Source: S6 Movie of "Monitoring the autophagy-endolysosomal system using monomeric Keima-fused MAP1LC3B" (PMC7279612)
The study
The authors made transgenic mice expressing LC3B, a protein found on autophagosome membranes, fused to the pH-sensitive fluorescent protein mKeima. They test it as a reporter of the autophagy-endolysosomal system in mice and in cultured mouse embryonic fibroblasts (MEFs) under different nutrient conditions.

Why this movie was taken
It is the nutrient-rich (DMEM) recording in a set that images mKeima-LC3B together with a dye for acidic vesicles; a companion movie switches the medium between DMEM and starvation medium (EBSS). Live MEFs from mKeima-LC3B mice, one merged panel. Green: mKeima excited at 458 nm (neutral pH signal). Red: mKeima excited at 561 nm (acidic pH signal). Blue: LysoTracker blue, which stains acidic vesicles. Overlapping colours mix in the merge. Confocal microscope, single plane, 37 °C and 5% CO2, one frame about every 2.5 s; the printed clock runs from 0 to 3 min 49 s. Scale bar 10 µm.

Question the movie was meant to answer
In cells kept in nutrient-rich medium, where are the neutral and acidic mKeima-LC3B signals and the LysoTracker signal, and do their positions, brightness or colour balance change over time?

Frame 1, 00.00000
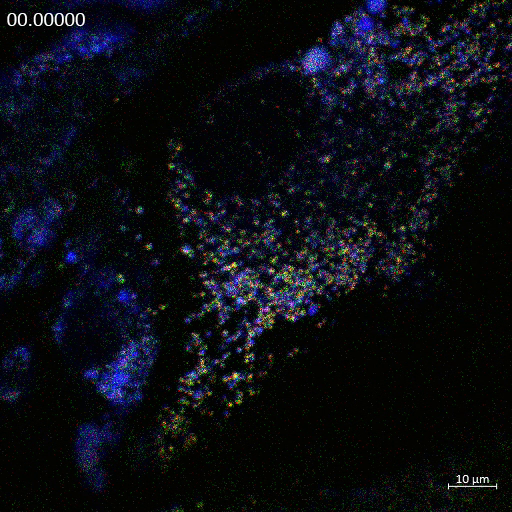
These fibroblasts continuously enclose cytoplasm in autophagosomes and deliver it to lysosomes for digestion. LC3B is conjugated to lipid on the forming autophagosome membrane, and the copies on its inner face are carried into the lysosome. The mKeima tag reports that journey: its 458 nm signal marks neutral surroundings and its 561 nm signal acidic ones. Since Keima is known to resist lysosomal proteases (PMC5618514), acidic signal can reflect past delivery as well as current flux. LysoTracker independently marks acidic compartments. With nutrients available, mTORC1 should restrain autophagy, as in other cells (PMC6888297), so this recording tests whether the basal balance holds steady.

At the start, the large central cell already holds hundreds of mKeima-LC3B puncta, densest on one side of its unlabelled nucleus and extending into its processes. Many carry neutral and acidic signals together, often touching or overlapping LysoTracker, which suggests a mixed population spanning autophagosomes and acidified autolysosomes or late endosomes. Pixel noise makes the balance in any single punctum uncertain. A few larger vesicles near the nucleus are LysoTracker-rich, probably swollen or clustered lysosomes. Neighbouring cells show clustered LysoTracker but little mKeima, so they have acidic compartments yet probably express less reporter or lie partly outside the focal plane.

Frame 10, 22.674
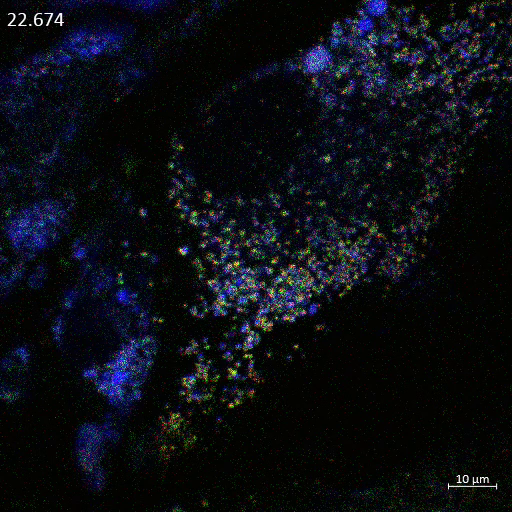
The central fibroblast is reshuffling its autophagic and acidic vesicles. In the lower process, mKeima-LC3B puncta change neighbours within seconds, and a gap opens between them and the crowded cell body on the side facing the neighbour, while a stream of vesicles along the outer edge still bridges the two. Kinesin and dynein probably move them along microtubules, with short pauses and crowding keeping most displacements small, although some puncta may simply leave the focal plane. In contrast, the large LysoTracker-rich vesicles beside the nucleus and an isolated mixed-signal punctum at the cell edge move by well under 1 µm, consistent with large size or tethering.

In a neighbouring cell, separate LysoTracker-positive lobes become one larger, more continuous cluster, probably by regrouping or a focal shift; fusion cannot be resolved. Neutral and acidic mKeima signals remain intermingled. Across the cell body the acidic-to-neutral ratio slips by about 4%, because acidic signal falls while neutral signal holds. So about 23 s in rich medium brings movement and no wave of acidification; if anything the balance moves slightly the other way. Such a small change could be uneven bleaching as easily as pH.

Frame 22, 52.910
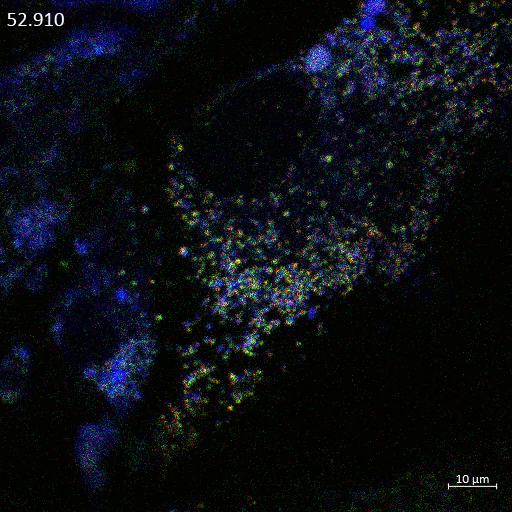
The central fibroblast opens a second vesicle-poor zone in its lower process while its puncta otherwise keep shuffling locally. From about 28 to 38 s, mKeima-LC3B puncta clear a band 2 to 3 µm wide across the process, and it stays nearly empty to the end of the interval, with rows and arcs of puncta on either side. The earlier gap beside the cell body stays sparse, bridged along the outer edge and by a few scattered vesicles. Vesicles on both sides persist, so they have redistributed over a micrometre or two. Short, opposing kinesin and dynein runs would do this; an unlabelled organelle or a local dip out of the thin focal plane could also empty the band.

The large LysoTracker-rich vesicles beside the nucleus and the isolated mixed-signal punctum remain nearly fixed. The neighbour's LysoTracker cluster swells until about 38 s and then shrinks, with its faint mKeima signals rising and falling in step, which fits a focal shift or regrouping better than a change in acidity.

Neutral and acidic mKeima signals still intermingle, but the cell body's acidic-to-neutral ratio is now about 10% below its starting value and LysoTracker about 8% below, with neutral signal unchanged. Slow loss of acidity and bleaching both fit, and neither measures autophagic flux.

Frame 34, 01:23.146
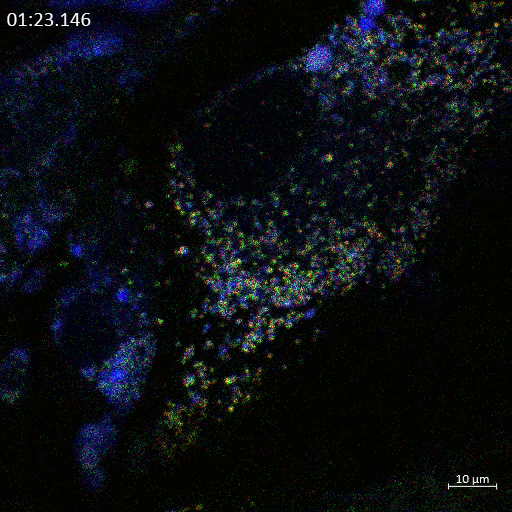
The central fibroblast still shuffles its autophagic and acidic vesicles without moving the population as a whole. In the lower process, mKeima-LC3B puncta that formed short rows loosen into smaller groups, while the sparse zone below the crowded cell body remains bridged by only a few vesicles and the clear band across the process stays open. The nearly fixed perinuclear LysoTracker-rich vesicles and edge punctum argue that these are local movements rather than whole-cell drift.

The clearest change is in a neighbour at the far side: its LysoTracker cluster keeps shrinking and becomes patchier over about 20 s. Its faint neutral and acidic mKeima signals fall along with LysoTracker, so the acidic vesicles probably disperse or leave the focal plane; loss of acidity alone should not dim the neutral signal. The cluster beside another neighbour's nucleus largely persists, so grouping stability differs among cells.

Neutral and acidic mKeima signals remain intermixed in the central cell. Their ratio and the LysoTracker signal drift down by a further few per cent, the opposite of the acidic surge a starvation-like response would give.

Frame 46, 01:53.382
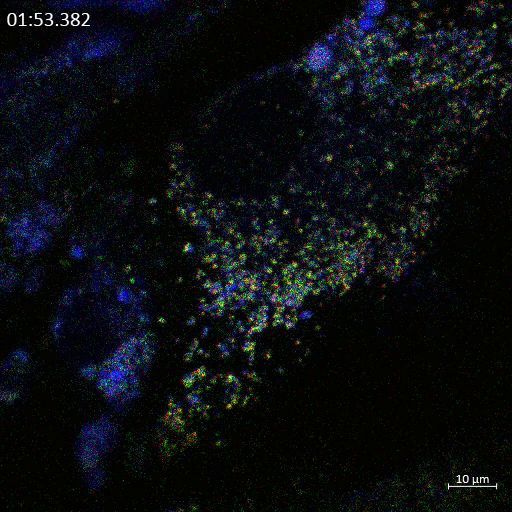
The central fibroblast continues to rearrange its autophagic and acidic vesicles locally, most clearly where the crowded cell body gives way to the lower process. A slanting row of mKeima-LC3B puncta along the body's lower edge breaks up. From about 01:36 some puncta line up as a strand reaching toward the process; it thins over the last 5 s or so but can still be made out at the end. Farther down, puncta loosely encircle a vesicle-poor space. Short microtubule runs probably contribute, while an unlabelled organelle or a local change in thickness could exclude vesicles from that space; neither is visible here.

The large perinuclear LysoTracker-rich vesicles creep by only a fraction of a micrometre, and the edge punctum shifts only slightly. The far-side neighbour's patchy acidic cluster stops shrinking, which favours regrouping or focal shift over progressive loss of acidity.

Neutral signal in the central cell now looks stronger relative to acidic signal. Averaged over the cell body, the neutral signal has kept its brightness while acidic signal is about 15% and LysoTracker about 20% below the start. That drift is larger than the frame-to-frame noise, but bleaching and a mild pH rise would look alike in this merge.

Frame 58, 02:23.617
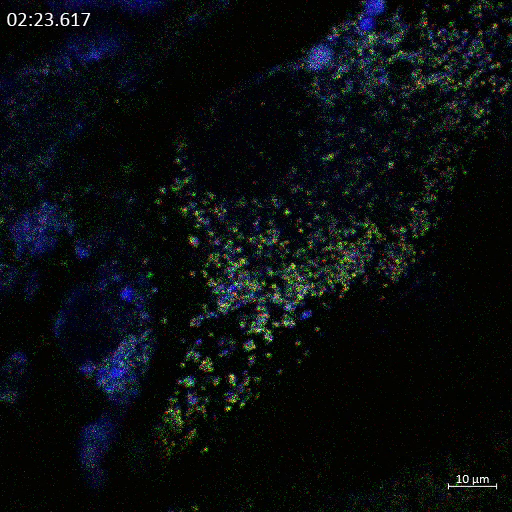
The central fibroblast keeps remodelling its vesicle field, and its flank beside the nucleus begins to shift. The isolated mixed-signal punctum, until now almost stationary outside the crowded cell body, moves about 2 µm toward it, and puncta along the nucleus's near flank start inward in the last several seconds. Directed vesicle transport could carry one punctum, but neighbouring puncta moving the same way suggest that the cell margin is being drawn in; no membrane marker shows it.

Lower down, the strand along the process's outer edge fills in again for roughly 15 to 20 s and then fades. At the cell body's lower corner, LysoTracker-positive and mixed mKeima-LC3B vesicles form a short row reaching toward the cell edge over roughly 10 to 15 s, and it persists to the end of the interval. Vesicles probably share a microtubule or neighbouring tracks, although none is labelled. The loose ring in the process breaks into scattered puncta, so chance spacing, a moving organelle or a passing focal change could have made it. A small round vesicle-free space near the large perinuclear LysoTracker-rich vesicles persists, so an unlabelled vacuole or lipid droplet may occupy it.

Those large vesicles hold position. Neutral and acidic mKeima signals remain intermingled, and the ratio's slow drift toward neutral continues by a few per cent.

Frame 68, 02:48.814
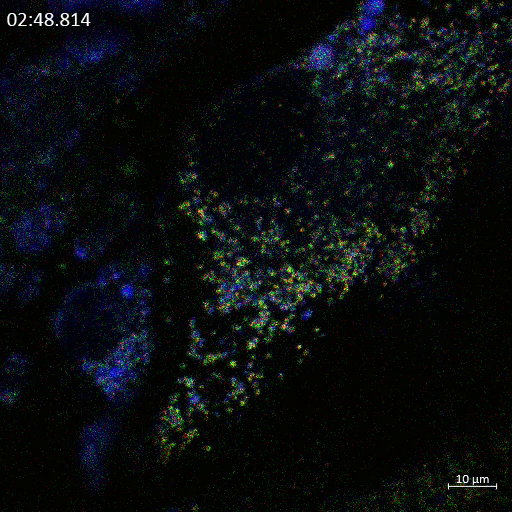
The central fibroblast draws in its flank beside the nucleus while vesicles regroup in the lower process. Puncta along that flank move 2 to 3 µm inward, mostly before about 02:35, and the once-isolated mixed-signal punctum travels about 2 µm and comes to lie against the crowded body. The large perinuclear LysoTracker-rich vesicles and their neighbouring vesicle-free space hold position, so this is not stage drift. Local retraction of the cell margin is the likeliest cause, though a turning nucleus could push vesicles too. A few small puncta remain outside the flank, perhaps left in a thin process or belonging to the neighbour.

Meanwhile the row of LysoTracker-positive and mixed mKeima-LC3B vesicles at the body's lower corner separates from the crowded region within about 8 s. By about 02:36 vesicles lining the process's edge meet a second row crossing it, forming an L-shaped chain that largely persists to the end of the interval. The quick rearrangement followed by a hold fits brief microtubule runs and then pausing or tethering, although individual vesicles cannot be followed with certainty. Just below the chain, puncta again surround a vesicle-poor space.

Neutral and acidic signals remain intermingled. Their ratio drifts slightly further toward neutral, without a step that would tie acidity to the regrouping.

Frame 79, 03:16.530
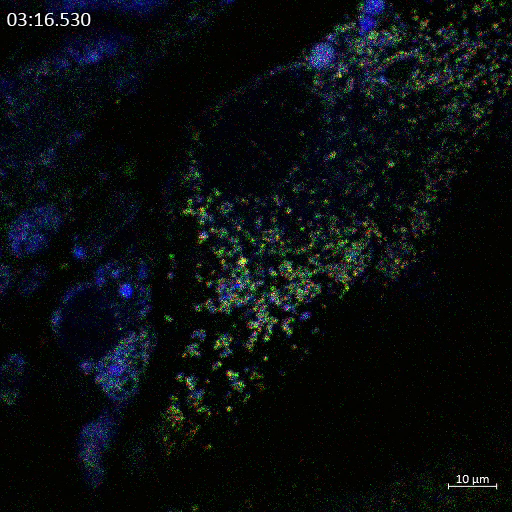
The central fibroblast's vesicle chain in the lower process comes apart, so its pause was temporary: from about 02:36 it lasted some 20 s. The arm crossing the process fragments first, by about 02:58, and mixed mKeima-LC3B and LysoTracker-positive vesicles then sit in two or three compact clumps that largely hold to 03:16. Vesicles probably resumed short motor runs and then paused or tethered to one another; merging cannot be resolved. The ring below also dissolves again, favouring chance spacing over a fixed organelle there.

Separate cells change together. Around 02:51 the central cell and its rounded neighbours dim in all three signals, while the thin process tip and a flat neighbouring cell brighten; by 02:56 this has reversed, so the neighbour's LysoTracker-rich regions fill out, the central cell's large vesicle looks brighter and rounder, and the tip fades. Opposite changes in thick and thin regions show a brief focal shift rather than acidification. The persistent vesicle-free space now has a clearer labelled rim, consistent with an unlabelled vacuole or droplet displacing vesicles. Neutral and acidic mKeima signals remain intermingled, and their ratio barely changes over this interval, so there is no convincing pH response.

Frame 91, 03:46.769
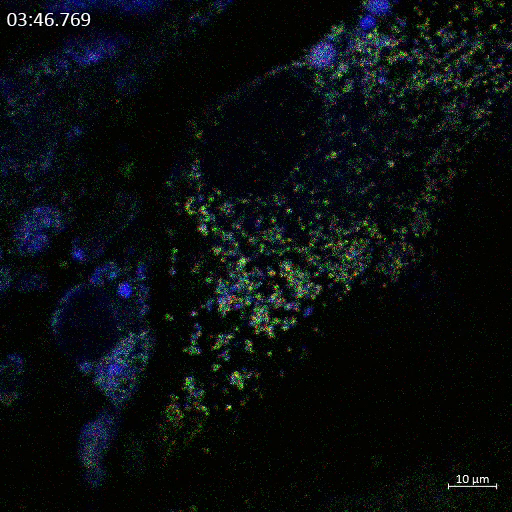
The central fibroblast ends the recording with its acidic and autophagic vesicles still being rearranged locally. In the lower process, the mixed mKeima-LC3B and LysoTracker-positive clumps mostly persist for this 30 s, changing outline and exchanging a few puncta across narrow gaps. That outlasts the earlier chain and suggests temporary tethering or crowding, although fusion still cannot be resolved. A LysoTracker-rich vesicle at the body's lower edge creeps by under 1 µm, while the large perinuclear vesicle hardly moves. The flank beside the nucleus stays drawn in, with a few small puncta still outside it.

The labelled rim of the vesicle-free space breaks up and puncta encroach on it, so my case for a stable vacuole or droplet is weaker; a focal change could also hide the rim. A neighbour's rounded LysoTracker region becomes notched, probably through regrouping or focus.

Neutral and acidic mKeima signals remain intermingled, but the balance is not where it began. Over nearly four minutes in rich medium the cell body's acidic mKeima signal has fallen by about a quarter and LysoTracker by about a third, while neutral signal has hardly changed. This is a slow drift with no step. Mild loss of acidity and bleaching both remain possible, and neither measures autophagic flux.

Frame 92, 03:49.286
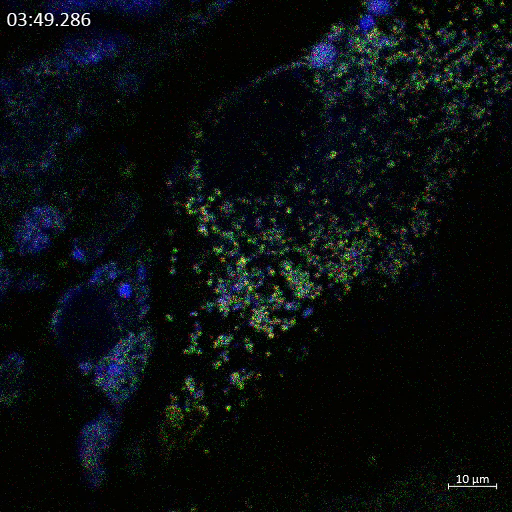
The central fibroblast shows no real change over these last 2.5 s, and its vesicles stay in the arrangement just described. The mixed mKeima-LC3B and LysoTracker-positive clumps in the lower process remain recognisable one by one, with their puncta shifting by less than about 1 µm. That fits vesicles that are paused, crowded or loosely tethered, with few if any making long motor-driven runs at this moment. The large perinuclear LysoTracker-rich vesicles and the neighbours' acidic clusters also hold position.

Puncta at the process tip outline a loose arc, but earlier rings dissolved, so it need not mark an organelle. Between these two frames neutral and acidic mKeima signals differ only by pixel noise. The recording therefore closes with local vesicle movement and no acidification in rich medium. It can serve as a baseline for the starvation switch, provided the slow drift toward neutral signal and the fading of LysoTracker are allowed for.

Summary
These fibroblasts enclose cytoplasm in LC3B-marked autophagosomes and deliver it to acidic lysosomes. mKeima-LC3B reports neutral and acidic stages, and LysoTracker marks acidic compartments. At 0 s the central cell held hundreds of puncta, crowded below its nucleus and continuous into the lower process. They then shuffled over seconds, probably by short microtubule runs and pauses. In the process, a gap beside the body opened by about 23 s and stayed sparse for two minutes, and a band 2 to 3 µm wide cleared from about 28 to 38 s. An L-shaped chain was present by about 02:36 and broke from 02:58, and separate clumps lasted from 03:16 to 03:49.

Two slower changes accompany this. Between about 02:10 and 02:50 the flank beside the nucleus drew in by about 3 to 4 µm, while the large perinuclear vesicle crept only about 2 µm over the whole recording. And throughout, acidic mKeima and LysoTracker signals declined gradually while neutral signal held.

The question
Location is clear from 0 s to 03:49: neutral and acidic mKeima signals intermingle in puncta around the nucleus and in the processes, often touching LysoTracker. The large perinuclear vesicles and most neighbouring clusters are mainly LysoTracker. Positions change throughout, and the process becomes sparser and clumpier by 03:16. In the cell body, neutral brightness is nearly constant, acidic mKeima falls by about a quarter and LysoTracker by about a third, so the acidic-to-neutral ratio drops by about 24%. The drift is smooth, apart from a brief focal shift near 02:51. It runs opposite to starvation: in the companion movie, switching to EBSS nearly doubles the ratio within about 20 s. Nothing like that happens here. The merge cannot fully separate a pH rise from bleaching, and it cannot measure flux.

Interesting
1. The drift could mean mild lysosomal alkalinisation; prolonged LysoTracker accumulation is reported to raise pH (PMC4341211). Bleaching is the main rival, since other LysoTracker dyes fade under strong light (PMC7254985). Against simple bleaching, neutral signal did not fall, a flat neighbour's diffuse signal lost only about 9% of its ratio, and the companion movie's ratio was stable through its first minute in DMEM with dye. A DMEM movie without dye drifted slightly the other way. Settings may differ, and selective bleaching of the acidic form is not excluded; moderate confidence. Separate channels with and without dye, several laser doses and a bafilomycin control would decide.

2. Vesicles in the lower process go from many scattered puncta to fewer compact clumps (about 42 to 34 resolvable puncta, mostly after 02:49). This could be tethering or fusion between autophagosomes and lysosomes, or vesicles leaving the plane. I am fairly sure of the clumping, not its cause. Fast z-stacks, with HOPS or syntaxin-17 knockdown, would test it.

3. The flank's inward move is a step lasting about 40 s, and a once-isolated punctum travels with it, almost 6 µm in all, while a neighbour's cluster shifts only about 1 µm. That argues against stage drift. The margin may be retracting or the nucleus turning; moderate confidence. Membrane and nuclear labels, with myosin inhibition, would distinguish these.

